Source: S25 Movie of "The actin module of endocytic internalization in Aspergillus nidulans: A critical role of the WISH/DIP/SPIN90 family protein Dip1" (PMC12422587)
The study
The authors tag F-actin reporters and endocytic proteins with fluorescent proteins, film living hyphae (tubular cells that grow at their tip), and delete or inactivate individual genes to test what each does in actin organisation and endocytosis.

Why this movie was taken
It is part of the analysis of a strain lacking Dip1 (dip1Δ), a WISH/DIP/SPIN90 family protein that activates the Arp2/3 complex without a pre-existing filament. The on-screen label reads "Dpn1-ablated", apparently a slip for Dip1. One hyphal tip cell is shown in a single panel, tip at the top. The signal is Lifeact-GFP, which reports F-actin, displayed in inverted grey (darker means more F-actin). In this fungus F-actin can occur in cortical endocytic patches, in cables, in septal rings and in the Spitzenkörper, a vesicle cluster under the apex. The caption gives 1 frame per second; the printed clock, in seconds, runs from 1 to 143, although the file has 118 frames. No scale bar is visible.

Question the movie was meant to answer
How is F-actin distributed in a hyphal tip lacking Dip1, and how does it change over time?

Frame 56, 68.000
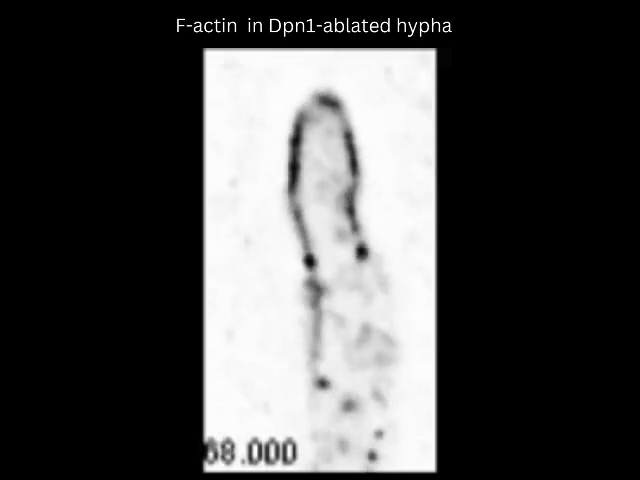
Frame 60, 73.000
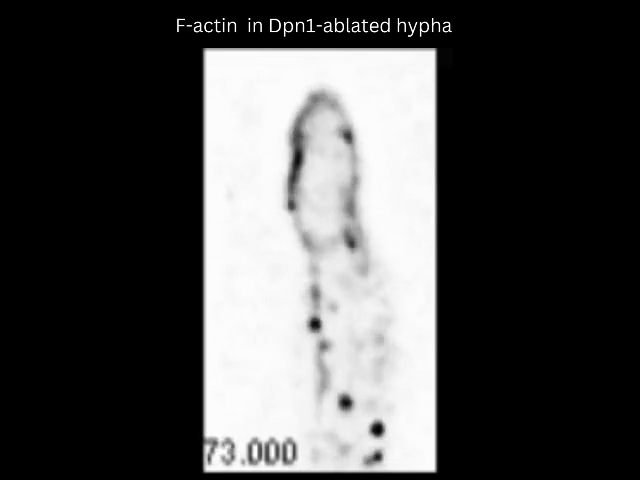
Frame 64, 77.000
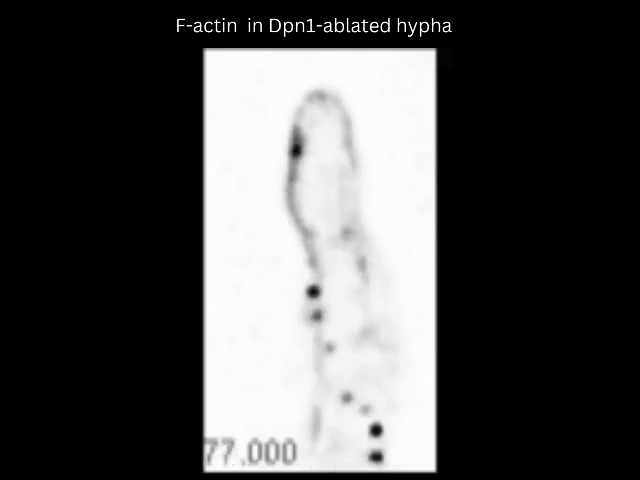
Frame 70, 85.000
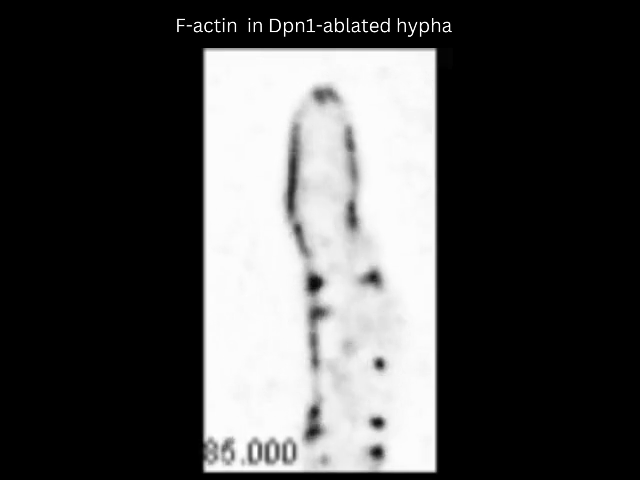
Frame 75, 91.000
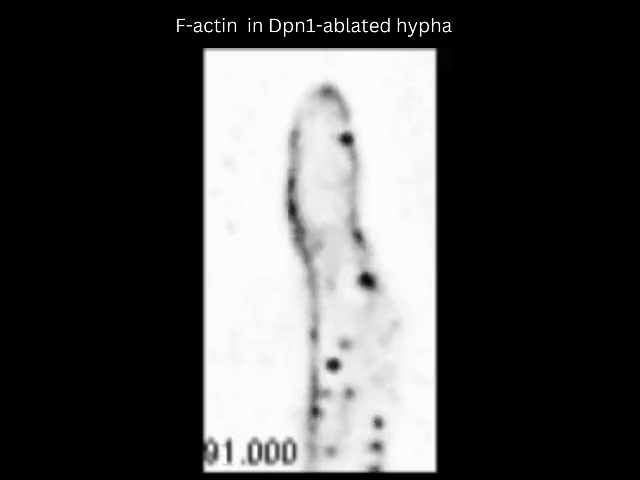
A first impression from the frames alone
One patch site stays occupied for about 23 s, longer than the lifetimes given in the notes. A compact focus lies at this place at 68-69 s, is intense at 73-77 s, and is still there at 81, 85-86 and 90-91 s, before fading by 93 s. Its position changes by less than about one focus diameter, with a small tipward step between 81 and 85 s. A neighbour just behind it persists for much of the same interval. The longest lifetimes noted elsewhere are 14-17 s. Either some patches without Dip1 are stalled or very long-lived, or the same spot fires again with almost no gap. The second would fit leftover filaments priming the next round of Arp2/3 branching, which would bypass the need for Dip1.

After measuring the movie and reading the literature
Actin spot lasts 25 seconds without Dip1
In a fungal cell lacking the actin-starting protein Dip1, one spot on the cell edge stayed lit with actin for about 25 seconds, which fits the slow patches the authors already reported for this mutant but could also be two ordinary patches overlapping.

Endocytic patches of Aspergillus normally hold F-actin for about 14 s. The first reader saw one site in a cell lacking Dip1 stay occupied for about 23 s and asked whether the patch was stalled or had fired twice. No coat marker was filmed, so that choice cannot be settled here.

The occupancy is real (1 site, 1 cell). The site is empty at 66 s, lit from 68 s, bright until 90 s, faint at 93-94 s and gone by 96 s: about 25-27 s. Display gain wanders, as the stamped clock's darkness shows; corrected for it, the signal rises to 77 s and falls, with a shoulder at 85-88 s and no return to background. The focus steps about 9 px tipward between 82 and 84 s, about 2 px of it image shift.

Two readings are nearly level. The first is a single slow patch. The authors report 23 +/- 3.9 s for Lifeact-GFP in dip1Δ, with values up to about 31 s, against about 14 s in wild type, and a similar change with fimbrin. They also describe a static phase followed by wobbling along the cell axis, which could be the step; that link is inference.

The second is two overlapping patches of about 15 s. My own measurements favour it more than I first allowed. At 79 s the spot fits two equal components 8 px apart (rms 23.8 to 12.5), and a strict link limit ends the track at 82 s, after 15.5 s. In this movie well-separated foci average 12.6-16.1 s, and only 7 of 48 or 10 of 39 reach 20 s. The tracker reads short, giving wild type 9.0-10.5 s in S17, where 4 of 65 or 4 of 43 reach 20 s; so long occupancy is rarer in wild type, not absent.

A causal re-firing is untested for this event. Births at recently vacated sites were no commoner than in time-shifted controls in S25 (15% against 13 +/- 3%). S26 gave an excess (25% against 11%), but broken tracks mimic it and its clock is doubtful. The mechanism, leftover filaments seeding Arp2/3, is already raised in the Discussion. In fission yeast without Dip1, the delay reported is of Wsp1 before actin appears, a different stage.

Verdict: the observation holds; the long lifetime is a published phenotype. 'Stalled' is not supported, two overlapping patches remain possible, and re-firing has no direct evidence.

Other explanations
1. Two overlapping patches, roughly 68-82 s and 79-94 s, about 15 s each, under one spot diameter apart: 0.45, almost level. FOR: two-component fit at 79-80 s, shoulder, step, 15.5 s track with the strict link, and a length typical of this movie; the neighbour visibly changes foci at 71-73 s. AGAINST: never two separately resolved maxima; no dip in the corrected signal.
Within this, a causal re-firing seeded by leftover filaments gets about 0.08. AGAINST: in S25, births within 9 px of a vanished focus after 3-10 frames were 15% against 13 +/- 3% in time-shifted controls (11% against 12% with looser tracking; n = 99 and 91). S26 showed an excess (25% against 11%, n = 751; 20% against 9%, n = 612), which goes the other way; broken tracks of long-lived foci would give the same, so I do not count it, but it is not refuted. Wild type S5 showed little excess (15% against 14%; 17% against 13%). Overlapping firing like this event was outside that test.
2. Display, drift or repeated-frame artefact: <0.02 for the occupancy. Consecutive frames all differ; drift is 2-3 px.
3. Focus arriving from elsewhere: <0.03; none seen approaching in every-frame crops.

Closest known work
Nearest: PMC12422587 (source, opened): same mutant and reporter, mean lifetime 23 s, remnant filaments proposed as seeds. What is left as new: only the untested idea of a second burst at the same site.
PMC9168731 (opened by passages): fission yeast; without Dip1, Wsp1 stays at the cortex, sometimes for hundreds of seconds, BEFORE actin assembles, and initiation falls. Same protein; but the delay precedes actin, whereas here F-actin itself persists.
PMC7707826 (opened by passages): fission yeast dip1Δ starts fewer patches, which assemble rapidly once begun and hold more Fim1. No re-firing in the passages read.
PMC13715591 (abstract in search only, not opened): budding-yeast homologue Ldb17 is an on-switch for endocytic actin.

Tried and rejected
My earlier draft gave 0.75 to a single patch of ordinary dip1Δ lifetime; the checks in a check (movie's own lifetimes, one- versus two-component fits) lowered this to 0.5. The first fits could not have shown two components because they used one per detected peak; a check replaced them, stopping with an error after f71, so 87-94 s was not fitted. Same-site rebirth: no excess in S25; S26 excess not accepted. S26 lifetimes in seconds rejected: streaks of roughly 40-100 nominal seconds and a tip that hardly advances over 300 frames, so either growth has stopped or the printed clock is wrong (inference); tracks up to 354 frames are probably merged. The automated S26 tip measurement failed at the panel edge. Trackers read wild type low (6-7 s in S5, 9.0-10.5 s in S17, published 13.7 s), so only comparisons are used. The first script failed on an import; the first clock crop missed the label.

